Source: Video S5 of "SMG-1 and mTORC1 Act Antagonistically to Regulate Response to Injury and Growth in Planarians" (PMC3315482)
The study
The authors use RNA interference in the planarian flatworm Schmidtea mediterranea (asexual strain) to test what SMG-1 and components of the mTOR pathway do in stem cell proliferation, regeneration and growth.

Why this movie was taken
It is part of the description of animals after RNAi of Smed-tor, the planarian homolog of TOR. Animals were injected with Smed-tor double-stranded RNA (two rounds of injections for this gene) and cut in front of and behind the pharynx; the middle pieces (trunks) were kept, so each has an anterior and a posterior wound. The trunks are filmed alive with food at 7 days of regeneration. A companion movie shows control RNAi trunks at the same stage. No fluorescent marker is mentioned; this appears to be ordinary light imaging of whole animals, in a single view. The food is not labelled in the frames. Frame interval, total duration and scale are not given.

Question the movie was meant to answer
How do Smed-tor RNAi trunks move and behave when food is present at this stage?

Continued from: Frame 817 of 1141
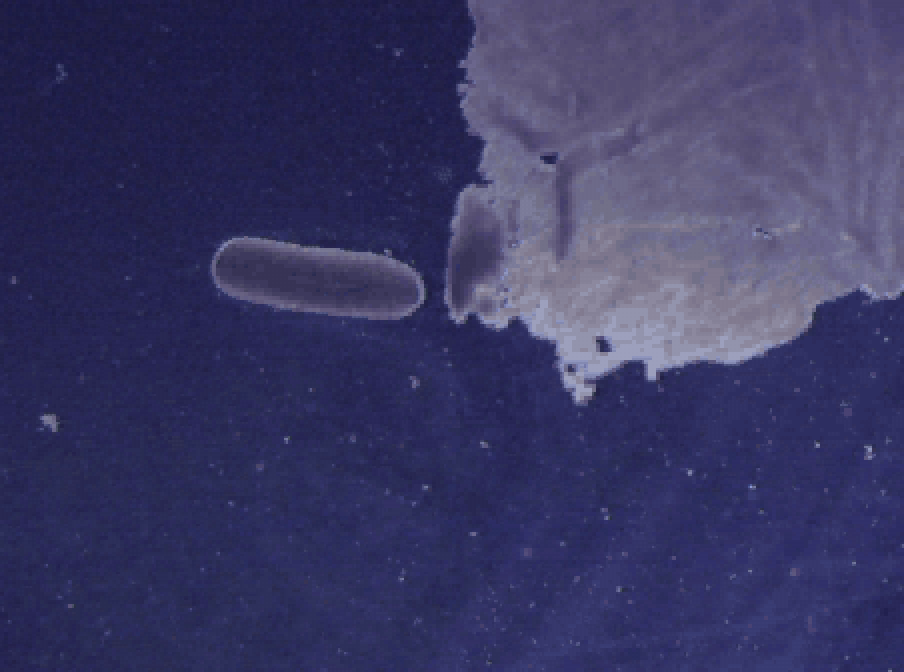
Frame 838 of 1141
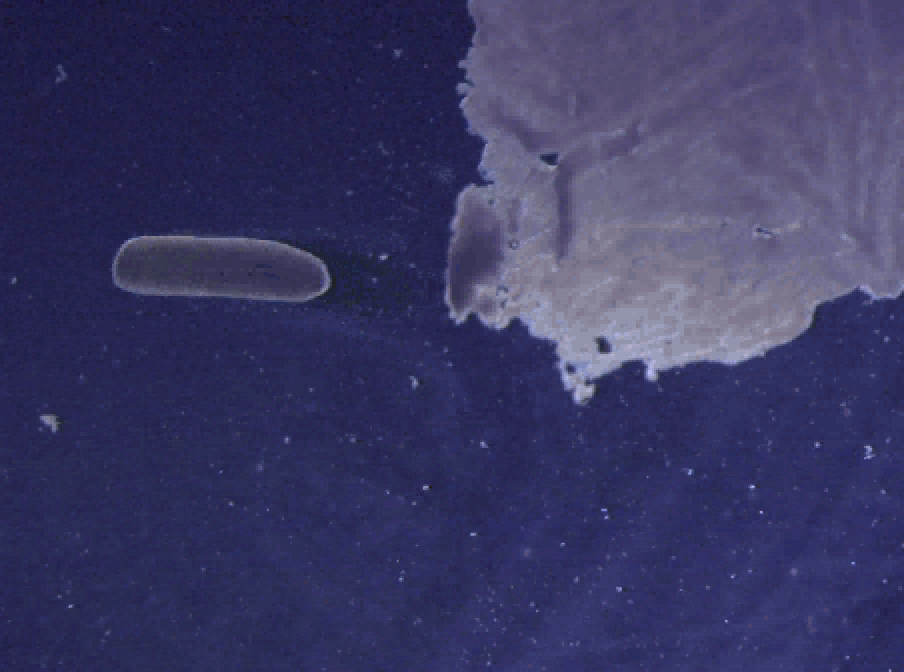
The trunk continues straight out into open water, putting about half a body length between itself and the food without slowing appreciably or turning back. Because it moves on at once, the near-stillness at the end of the last interval was not a behavioural pause. Both ends advance almost equally and body length changes by only a few percent, so beating ventral cilia probably remain the main drive. The front veers slightly, drawing the body into a shallow arc that suggests mild contraction along one flank.

The trailing end now tapers obliquely while the front stays broad and blunt, so my description of the two ends as alike needs softening. Uneven muscle tone could shape the rear this way, as could slight tail outgrowth; without a distinct pale blastema I cannot separate them. The dark wake may be a compression effect, so I would not call it a mucus trail. Leaving steadily so soon after contact again shows no sign of feeding.

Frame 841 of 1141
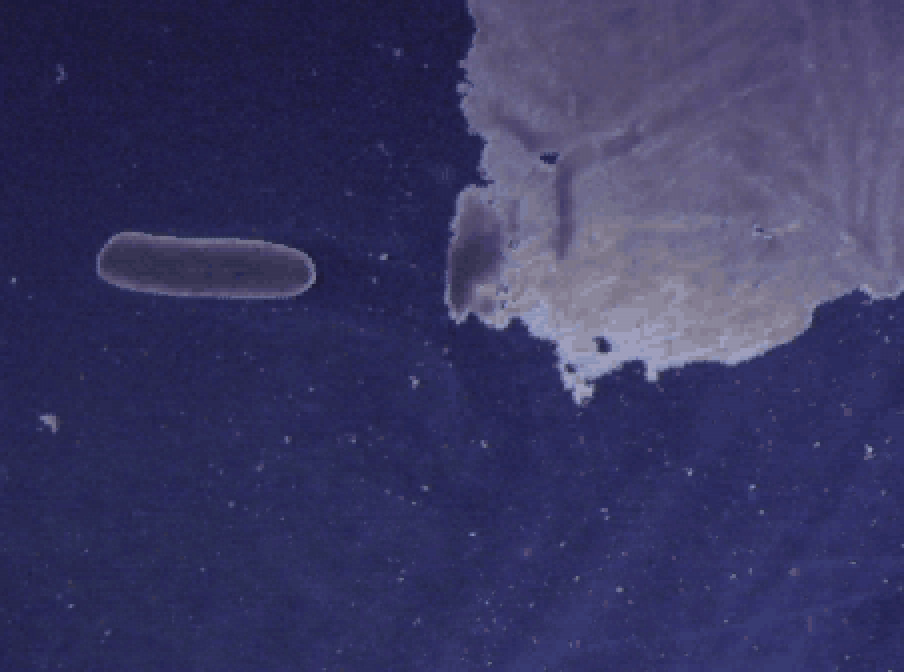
The trunk keeps gliding away from the food and straightens as its rear falls into line behind the front. Leading and trailing ends each advance about 6–7% of a body length and overall length barely changes, so steady thrust from ventral cilia remains more likely than stretch-and-pull by muscle. The front edges slightly to one side, and its end becomes a little oblique, probably through a small difference in muscle tone between the flanks.

The oblique taper at the trailing end softens into a more even, rounded outline. A change this quick cannot be growth, so I would now attribute most of that taper to posture rather than slight tail outgrowth. The dark wake fades abruptly, in keeping with a compression effect rather than a mucus trail. There is still no turn back toward the food, and no resolvable eyespots.

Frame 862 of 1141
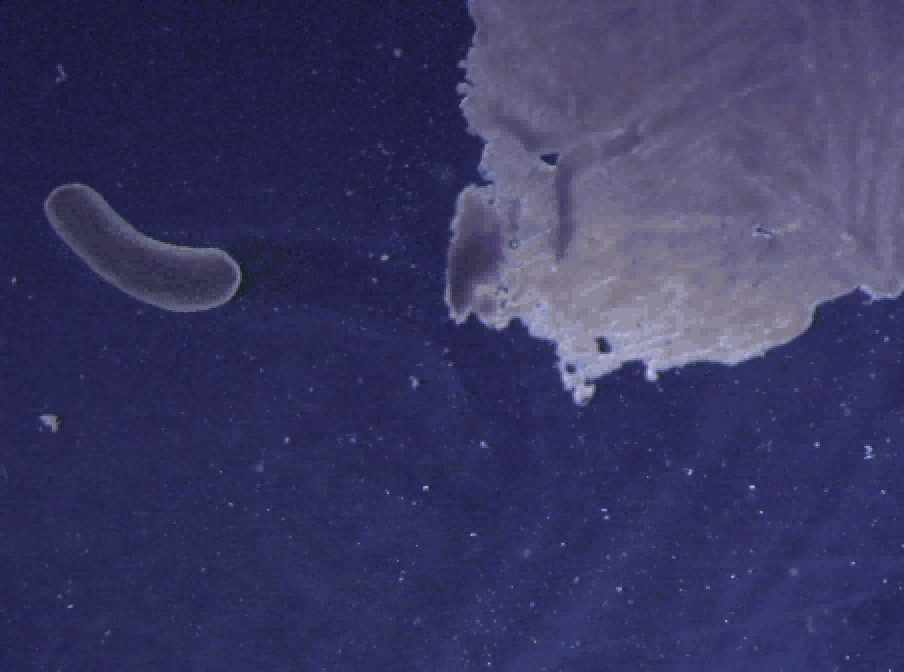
The trunk begins another turn in open water, and its ventral cilia probably keep up their thrust while body-wall muscle steers. The front bends first, swinging through roughly 40–50 degrees, while both ends advance about a third of a body length and the length along the arc stays nearly constant. The bend then shifts from the front third past mid-body but stays almost fixed relative to the ground, so the rear moves into a curve the front has already made. This suggests that contraction of the inner flank passes backward as the animal advances. The same pattern appeared beside the flap, but here nothing touches the body, so nerve cords and muscle can evidently coordinate it without contact with food.

The leading part becomes slimmer than the rear, while the rear ends broad and round, which supports posture rather than tail outgrowth as the cause of its earlier taper. The new heading still does not point back to the food, and I can resolve no eyespots. Exploration remains likelier than homing, although the turn could continue.

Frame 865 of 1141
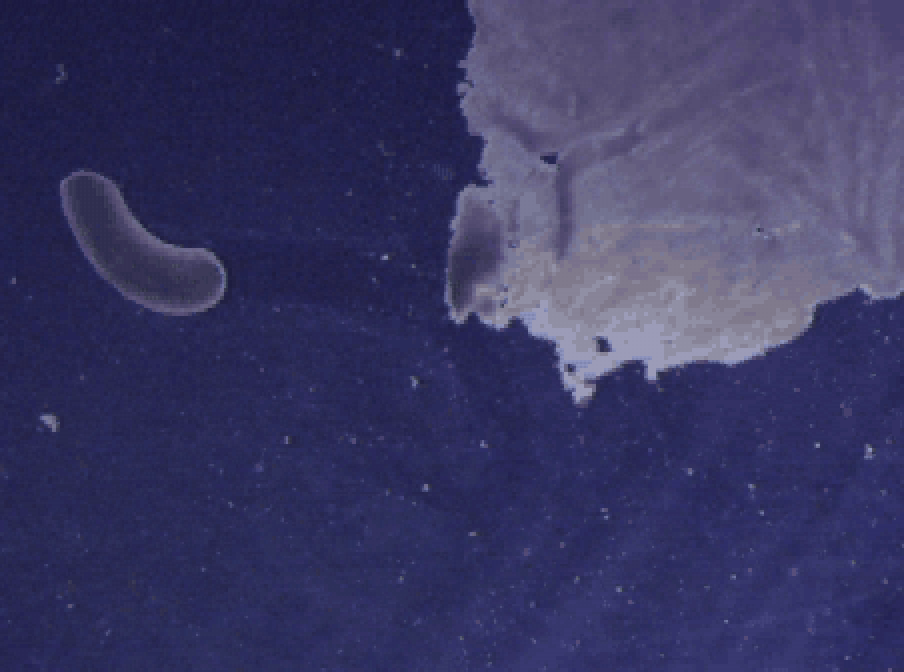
The trunk tightens its turn, now swinging the front half more than it travels forward. The rear creeps ahead by about 6–7% of a body length, much as during straight gliding. The front shifts mostly sideways, by roughly a tenth of a body length, and its heading rotates about another 20–25 degrees toward the food's side. The ends draw closer as the body folds into a deeper curve. Body-wall muscle along the inner flank is probably still shortening, while ventral cilia keep pushing the rear into the bend. This adds to my last note: the front is not simply laying down a path for the rear, but is still being pulled round.

The animal is now heading roughly alongside the food's margin rather than at it. A continued turn could bring it back, which an odour cue might explain, but its earlier looping makes exploration just as plausible. The front stays blunt, with no resolvable eyespots.

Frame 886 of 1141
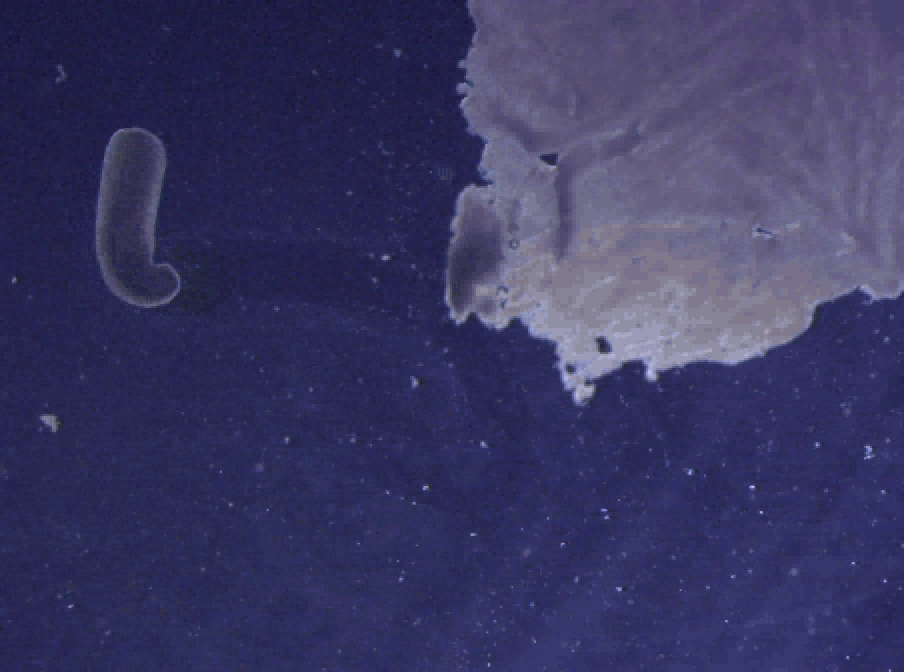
The trunk finishes the swing and then glides straight on the new heading, so steering gives way to forward travel while the bend passes to the rear. The front first shifts mainly sideways, rotating another 35–40 degrees, then advances almost directly along its axis. The bend stays nearly fixed relative to the ground as the body slides through it, leaving a shrinking, narrowed rear lobe still to come round. Front flank muscles have probably returned to even tone while inner-flank contraction persists behind, with ventral cilia supplying thrust throughout.

A sharp inner-flank crease forms again near the trailing end. It arises in open water as the bend tightens there, supporting body-wall buckling during strong turns. Its repeated position could also reflect stiffer tissue near the posterior wound, though that is a guess.

The front settles roughly parallel to the food's margin instead of facing it, so this turn has not become a direct return. Looping exploration remains likelier than homing.

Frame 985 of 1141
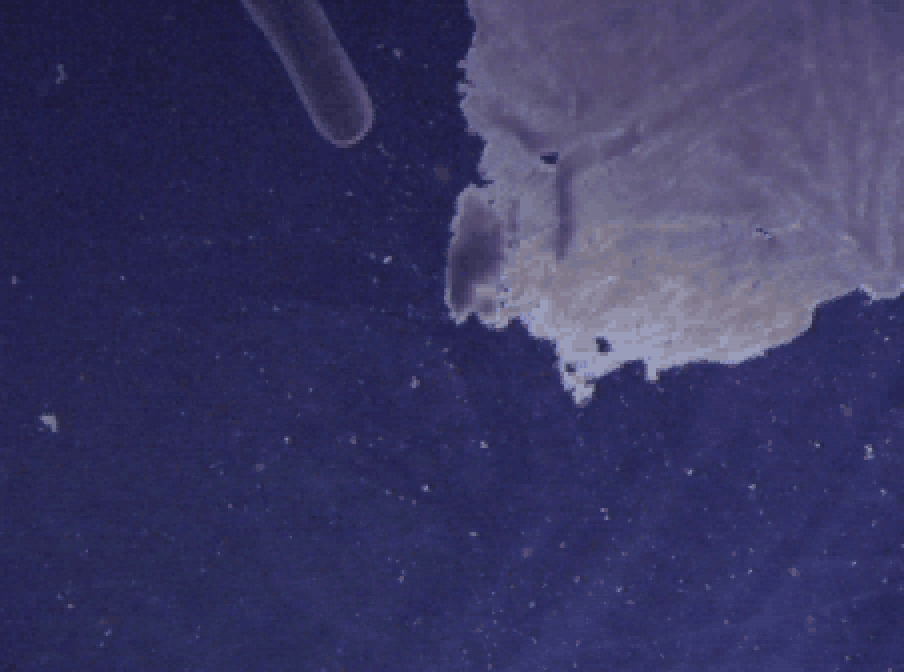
The trunk makes another sweeping turn, this time without slowing, and comes back toward the food. It first straightens and glides on along the margin, and the rear crease vanishes, which favours buckling during strong contraction over the stiffer wound tissue I suggested. The front then curves toward the food's side and doubles back through roughly 140 degrees. Part of the bend lies outside the view, but the rear follows the front round at a nearly constant pace. Ventral cilia therefore probably kept full thrust while flank muscle steered, unlike the earlier tight hooks, where travel slowed.

This turn has the same handedness as the last one, so together they make well over half a circle. The animal now converges obliquely on the food, with its front just over half a body length away, but its axis still points past the flap's outer edge. Odour could be drawing it back, yet repeated looping would also do this. The leading end is slim, rounded and without resolvable eyespots.

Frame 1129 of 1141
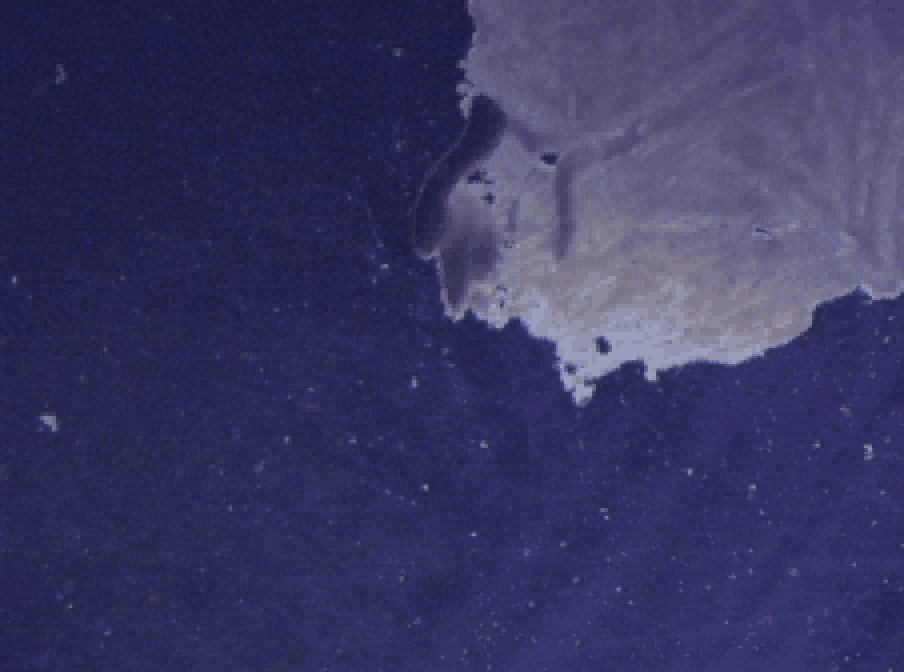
The trunk makes its longest recent contact with the food margin, and its progress slows there for the first time in this series of approaches. It glides in at near-full pace, curves its front toward the flap, and draws its rear into a C as it enters. It then swings through well over a right angle and ends along the margin, front presumably leading away from the flap. Ventral cilia probably still supply thrust while flank muscle steers, but over the last part the front advances much less than it did in open water.

The flap changes shape and gaps open beside the body, so the animal is probably pushing against or under loose food. This contact reopens the possibility of attraction by odour or taste, though obstruction could also slow it. The narrow, dark body may be tilted or partly covered, so it does not show shrinkage. No pharynx is visible, and lingering is not proof of feeding.

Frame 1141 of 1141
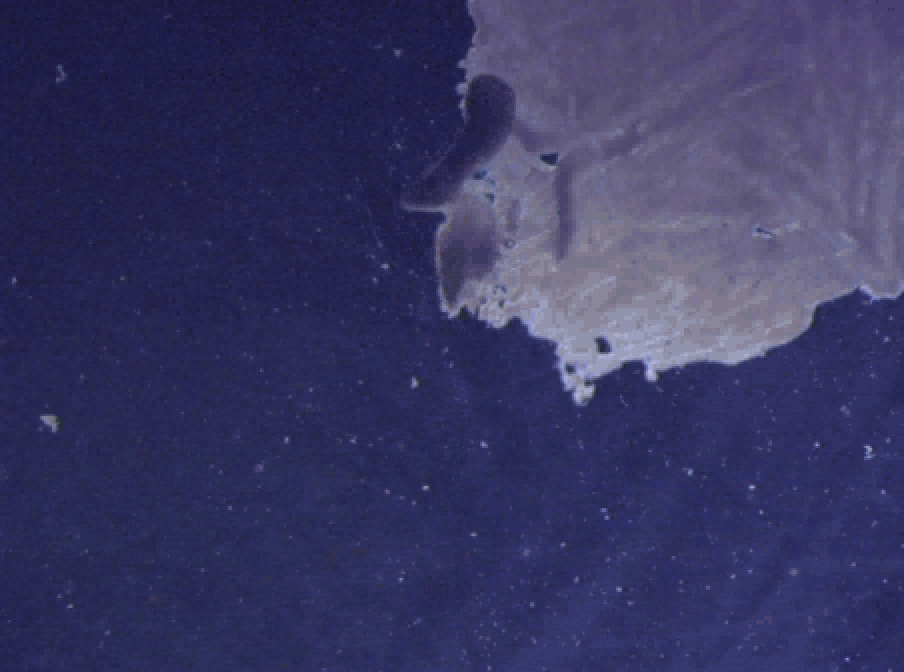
The trunk keeps creeping along the food margin as the movie ends, drawing its rear off the flap rather than settling to feed. The presumed front advances steadily by about an eighth of a body length onto the edge of the sheet. The rear first swings into open water as a rounded lobe, then is drawn forward and becomes a thin, oblique edge. Flank muscle probably swings the rear while ventral cilia pull the animal along; the thin edge is probably a tilted or folded body margin, since tissue cannot regrow this fast.

The body broadens again, confirming that its narrow look was posture, and the flap's gaps partly close as the rear clears it, so the earlier slowing owed at least something to loose food in the way.

No pharynx is visible, though the ventral side is hidden. Overall, *Smed-tor* RNAi leaves gliding and steering working, with repeated food contact but no demonstrated feeding and no resolvable eyespots. In the companion control movie one trunk instead stays attached to the food throughout, but a second glides along the food as this one does, so a single RNAi animal cannot settle whether TOR loss is the cause.

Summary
A planarian trunk keeps gut, muscle, nerve cords and pharynx but must rebuild its head and tail. TOR normally couples nutrients and growth signals to cell growth. After *Smed-tor* RNAi, this trunk has closed wounds but blunt ends and no resolvable eyespots (frame 1). That is consistent with limited outgrowth, but posture also rounds the ends, and trunk ends in the control movie look blunt at this resolution too.

It nevertheless moves almost continuously, probably on ventral cilia, while body-wall muscle steers. One animal is almost certainly followed throughout. Its departure from the small food piece is not filmed. By frame 145 it has moved onto the large sheet, then turns along it (289) and leaves (433). In open water it turns one way, then loops back the other way without touching the food (457–616), returns through two opposite hooks (616–742), grazes a loose flap (766–793) and departs (814–841). Further turns (862–985) bring it back for longer contact, with slower progress (by 1129), and it is creeping along the margin at the end (1141). Actual times are unknown because no frame interval is given.

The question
The movie answers this partly. The trunk glides steadily, bends strongly to either side and coordinates turns in open water (frames 457–742 and 862–985), so locomotion does not visibly fail. Around food it makes repeated contacts but moves on: it crosses the sheet and leaves (289–433), and grazes the flap without pausing (766–814). The last contact is slower (1129–1141), about a third of the open-water rate, but loose food may have obstructed it. I saw no extended pharynx or sustained stop, although the ventral side is hidden, so feeding is not demonstrated or excluded.

The companion control movie, captioned as showing trunks attracted to food and able to eat at this stage, contains a clear contrast: one trunk keeps one end at the food throughout while its free end sways. A second control trunk, however, glides along the food and is still moving at the end. In other work, decapitated *Girardia dorotocephala* fed in only 20–30% of chemotaxis trials at 5–7 days, recovering by day 10 (PMC8662385). The failure to settle therefore fits a weakened food response after TOR loss, but one RNAi animal cannot prove it or separate it from slow head regrowth.

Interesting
1. The rear often follows a bend that stays nearly fixed relative to the ground (790, 862, 886). Flank contraction may pass backward along the nerve cords, apparently without a fully rebuilt head. The pattern is fairly clear, the mechanism a guess. Midline tracking, nerve-cord cuts and brain-marker staining would test it.

2. The trunk leaves food yet keeps looping back (601, 742, 985, 1129). It may detect odour but fail to switch to the anchored feeding seen in one control trunk, or simply wander. My confidence is low. Tracking many control and RNAi trunks with food and inert decoys, then measuring ingestion of dyed food, would separate sensing from feeding.

3. A crease repeatedly forms near the rear during tight turns (601, 742, 886) and vanishes on straightening. It is probably buckling over contracted muscle, with moderate confidence; stiffer wound tissue is less likely. Comparing uncut and control animals, with muscle-fibre and wound staining, would test this.

